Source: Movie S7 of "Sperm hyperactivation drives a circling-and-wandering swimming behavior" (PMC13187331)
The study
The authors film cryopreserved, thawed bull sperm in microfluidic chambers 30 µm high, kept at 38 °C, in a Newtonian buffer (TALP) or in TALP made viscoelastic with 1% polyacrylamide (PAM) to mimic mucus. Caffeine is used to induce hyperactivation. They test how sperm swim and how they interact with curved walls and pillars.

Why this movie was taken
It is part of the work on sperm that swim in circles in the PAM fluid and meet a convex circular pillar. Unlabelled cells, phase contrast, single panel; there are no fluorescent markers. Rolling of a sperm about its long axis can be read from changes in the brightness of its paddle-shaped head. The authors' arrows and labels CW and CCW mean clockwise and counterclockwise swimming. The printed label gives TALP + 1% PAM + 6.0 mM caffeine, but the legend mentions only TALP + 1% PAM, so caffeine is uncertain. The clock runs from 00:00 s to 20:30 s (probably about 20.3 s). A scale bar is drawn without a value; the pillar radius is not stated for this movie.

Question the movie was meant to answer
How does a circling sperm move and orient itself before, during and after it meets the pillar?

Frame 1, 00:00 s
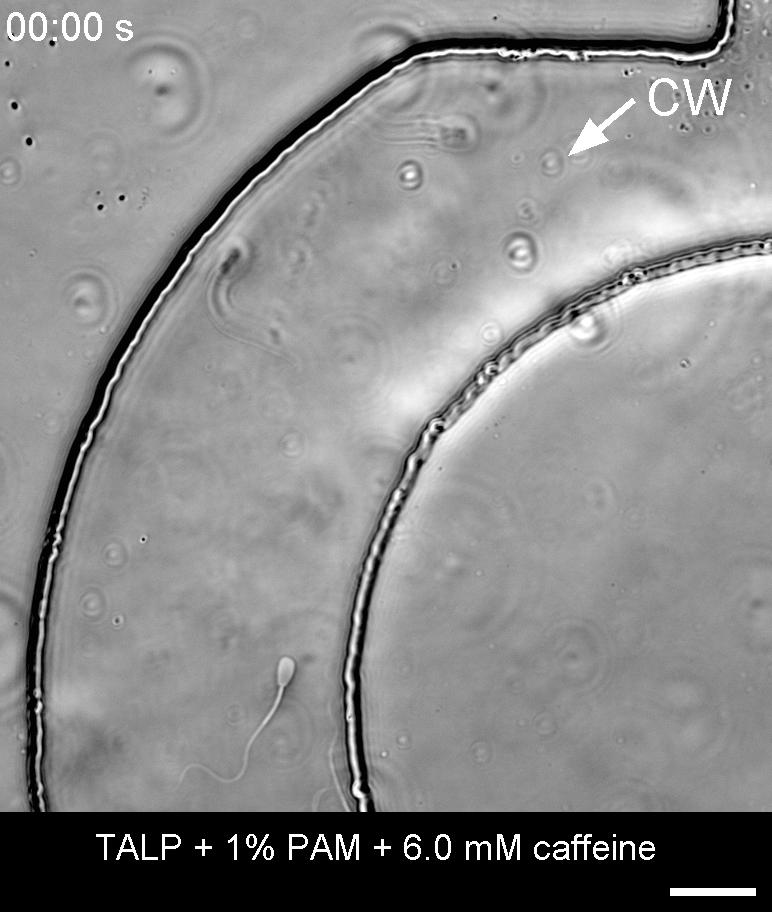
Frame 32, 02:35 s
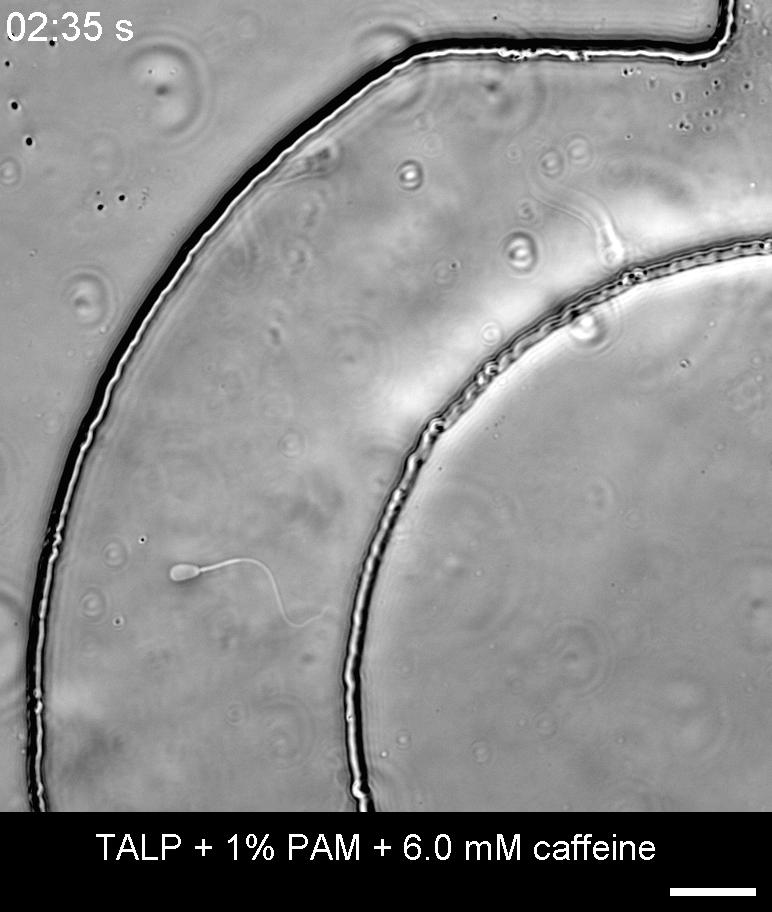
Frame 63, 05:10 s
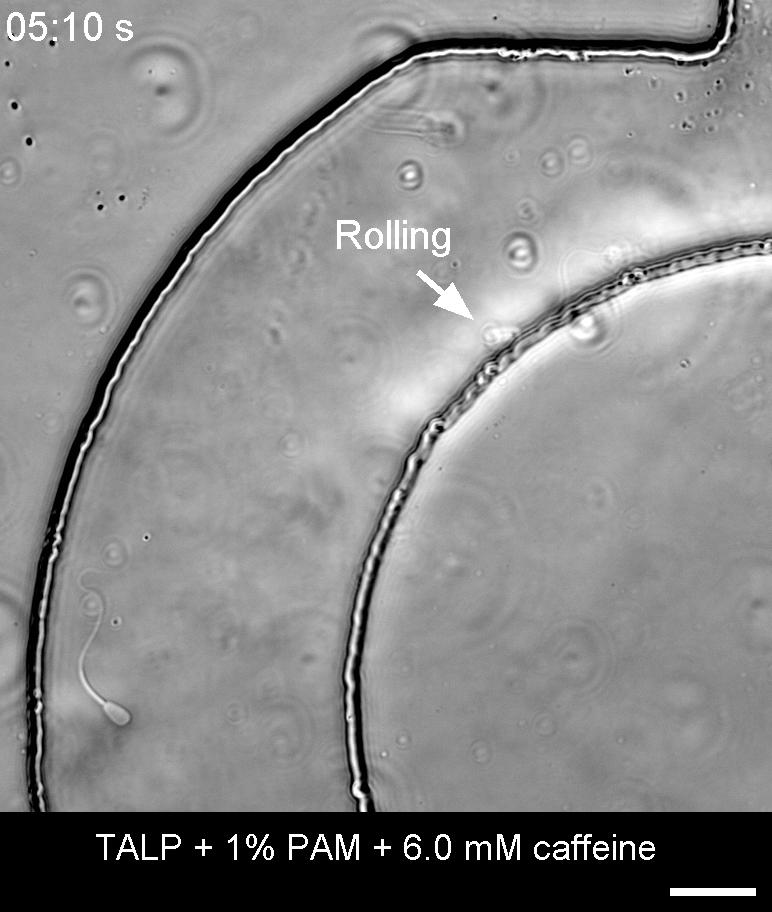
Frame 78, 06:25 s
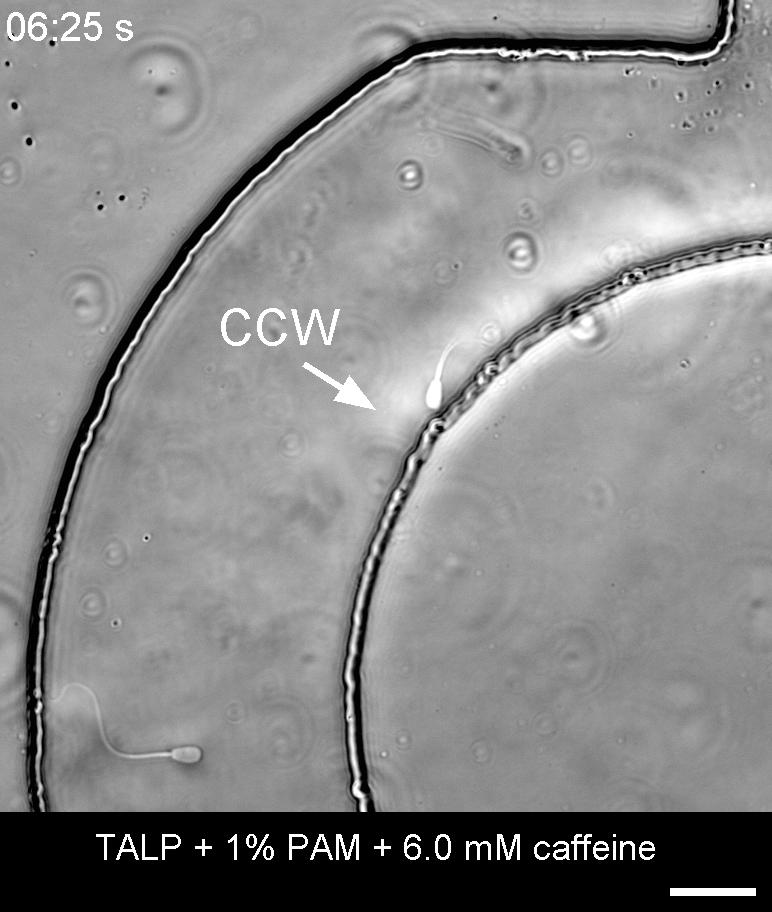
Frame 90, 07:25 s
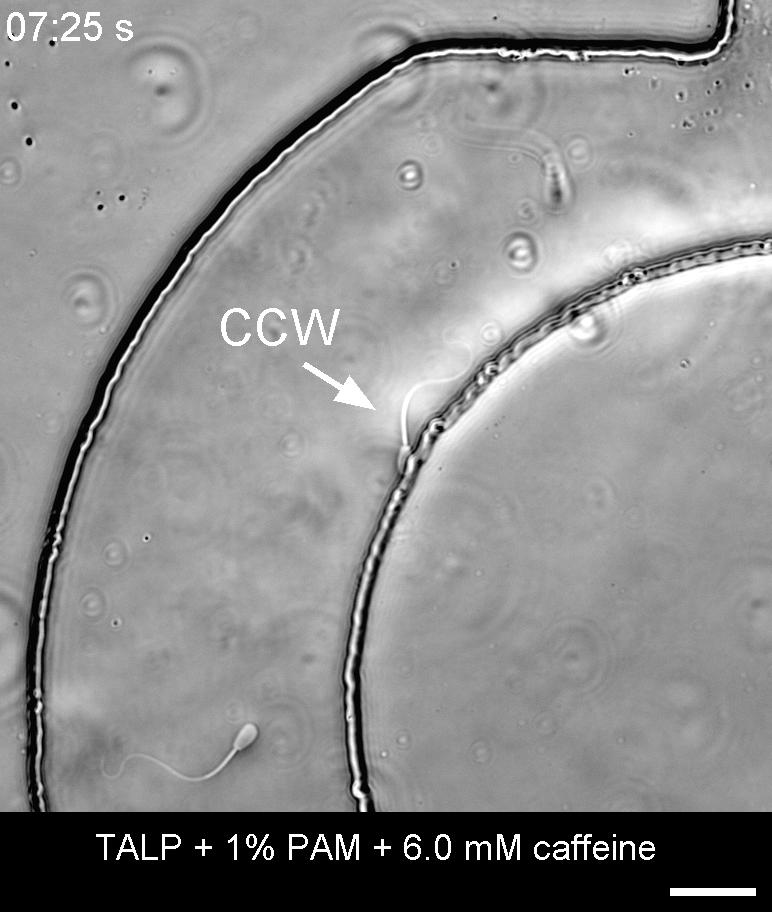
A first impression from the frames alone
Swimming handedness goes with focal depth, so the reversal may be a transfer between chamber floor and roof. Seen: the marked and third cells are blurred in the same way (dark-cored head, doubled flagellum) when they occupy the same spot at frames 1 and 63, and both turn clockwise. The comparison cell stays focused and turns counterclockwise. The marked cell switches blur and direction together between frames 57 and 78, then stays in the comparison cell's focus until it leaves. The third cell keeps both. Established: a chiral swimmer with one fixed handedness relative to the surface it faces looks clockwise on one surface and counterclockwise on the opposite one, seen from one side. Inference: the beat bias need not change at all. The vertical pillar may act as a ramp that carries the cell from one horizontal surface to the other, and that passage turns it over. The background describes rolling, not surface transfer. Only three cells support this.

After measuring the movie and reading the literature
Sperm turning direction depends on depth
In two movies of bull sperm in a mucus-like fluid, nearly all sharply focused cells circled counterclockwise and nearly all blurred ones clockwise (S2: 82 of 83 track segments), and the one sperm filmed reversing at a pillar changed focus for good at the same time, which suggests, but does not prove, a move between the chamber's two surfaces.

What could not be tested comes first. Depth was never calibrated, one reversal is filmed, and the beat was not measured. So 'floor', 'roof' and 'ramp' remain inferences.

A sperm that has stopped rolling swims in circles against a flat surface. If its bend is fixed relative to that surface, cells on floor and roof must look opposite to one camera. The first reader suspected this from three cells.

The pixels agree for 3 of 3 cells. The sharp cell turned counterclockwise throughout. The marked cell began clockwise with its flagellum split by 13.0 px; the third, also clockwise, showed 12.5 px. Rolling at the pillar, the marked cell narrowed to 5 px, turned counterclockwise at frames 68-80 and then stayed single-lined. It flashes edge-on before sharpening. The third cell met the same pillar stretch, and left blurred and clockwise, so contact alone is not enough: 1 of 2 contacts reversed. Fringes close to the pillar are distorted for both cells and carry no weight here.

Movie S2, without a pillar, is the main test. I scored focus in 87 shuffled tracks before seeing direction: 14 blurred clockwise, 1 blurred counterclockwise, 0 focused clockwise, 70 focused counterclockwise, 2 ambiguous. Two blurred clockwise tracks are joins of different cells; without them 82 of 83 agree. The 12 remaining blurred clockwise tracks come from about eight cells at most. Against this, an earlier tracker left a few apparently focused clockwise tracks that I did not trace individually, and in S6 at least one blurred cell moved counterclockwise along the pillar, where the wall may steer it. S6 also gave one sharp counterclockwise and one blurred clockwise cell.

Direction therefore goes with depth in S7 and S2. I make no claim for other fluids or species. Rolling is not displaced, since a cell with a fixed bias needs a net half roll to change surface; what is added is where it ends up. A half roll in place is less likely, because focus changed for good, but one event cannot exclude it.

The paper reports rolling that reverses chirality and leads to entrapment, and 85% counterclockwise trapped cells. I found no mention of depth, though Fig. S10b contains the focus change; the peer-review search was inconclusive. The nearest paper opened already reports rolling that switches direction. The opposite-surface rule is established knowledge, so this is a new case of a known kind. A two-plane recording would settle it.

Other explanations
1. Half roll in place at constant depth (simplest reading of the paper's wording). For: rolling flashes are real; this needs no transfer. Against: A stays sharp to the end of its track; 0 focused CW tracks in the blind S2 set (but see the apparent ones). About 0.12. Rolling as such is not a rival: transfer with a fixed body bias needs a net half roll.
2. Change in beat asymmetry. Flagellar asymmetry was not measured, so not excluded directly; it does not explain the S2 pairing. About 0.04.
3. Focus change is an optical effect of pillar or rolling. For: fringes and sharpness are distorted at the pillar, for B too. Against: A stays single-lined for about 70 frames afterwards, B leaves blurred. About 0.02.
4. Two populations of opposite handedness at different depths. Fits S2 and B and C alone; does not fit A, which changed both. Rests on one cell. About 0.04 for the S7 reversal.
5. Cell swap in tracking. A and B are separate and visible throughout contact. About 0.01.

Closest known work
Nearest paper opened: PMC8387022 (eLife 2021; keyword passages only). Same: bovine sperm in PAM stop rolling and circle; a figure legend says infrequent rolling changes CW to CCW or vice versa. Differs: no link to depth or opposite surfaces in the passages read. What is left as new: the pairing of direction with focal depth (S7 and S2), and one reversal that coincides with a lasting depth change.
Abstracts seen only, not opened: PMC4354980 (mouse, sparse rolling abruptly changes swimming); PMC6023239 (mouse, chirality of rolling by holography); PMC9502204 (conserved CW path chirality of mouse sperm); PMC4667638 (human and bull sperm slither flat within 1 um of a surface); PMC4876399 (bull sperm follow corners and walls).
Established knowledge, not retrieved here: a chiral surface swimmer looks opposite on opposite surfaces.

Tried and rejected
- Head-patch sharpness and profile width fail to separate the states cleanly; doubling and images were used.
- First S2 tracker: 58 CCW, 9 straight, 13 CW tracks; brightness differed (median 36 vs 25, p = 0.0002) but overlapped, and some CW tracks looked focused (69, 71, 74), others being stuck cells, particles or swaps. It was replaced by an energy tracker with minimum travel and turning; absence of focused CW tracks depends on that filter.
- Fisher p of 4e-15 is not used: tracks repeat cells and two blurred CW tracks are composites.
- S6 left kymograph shows movement both ways around the pillar; depth could not be matched to cells, and at least one blurred cell went CCW.
- Frames 204-205 are not a visible splice.

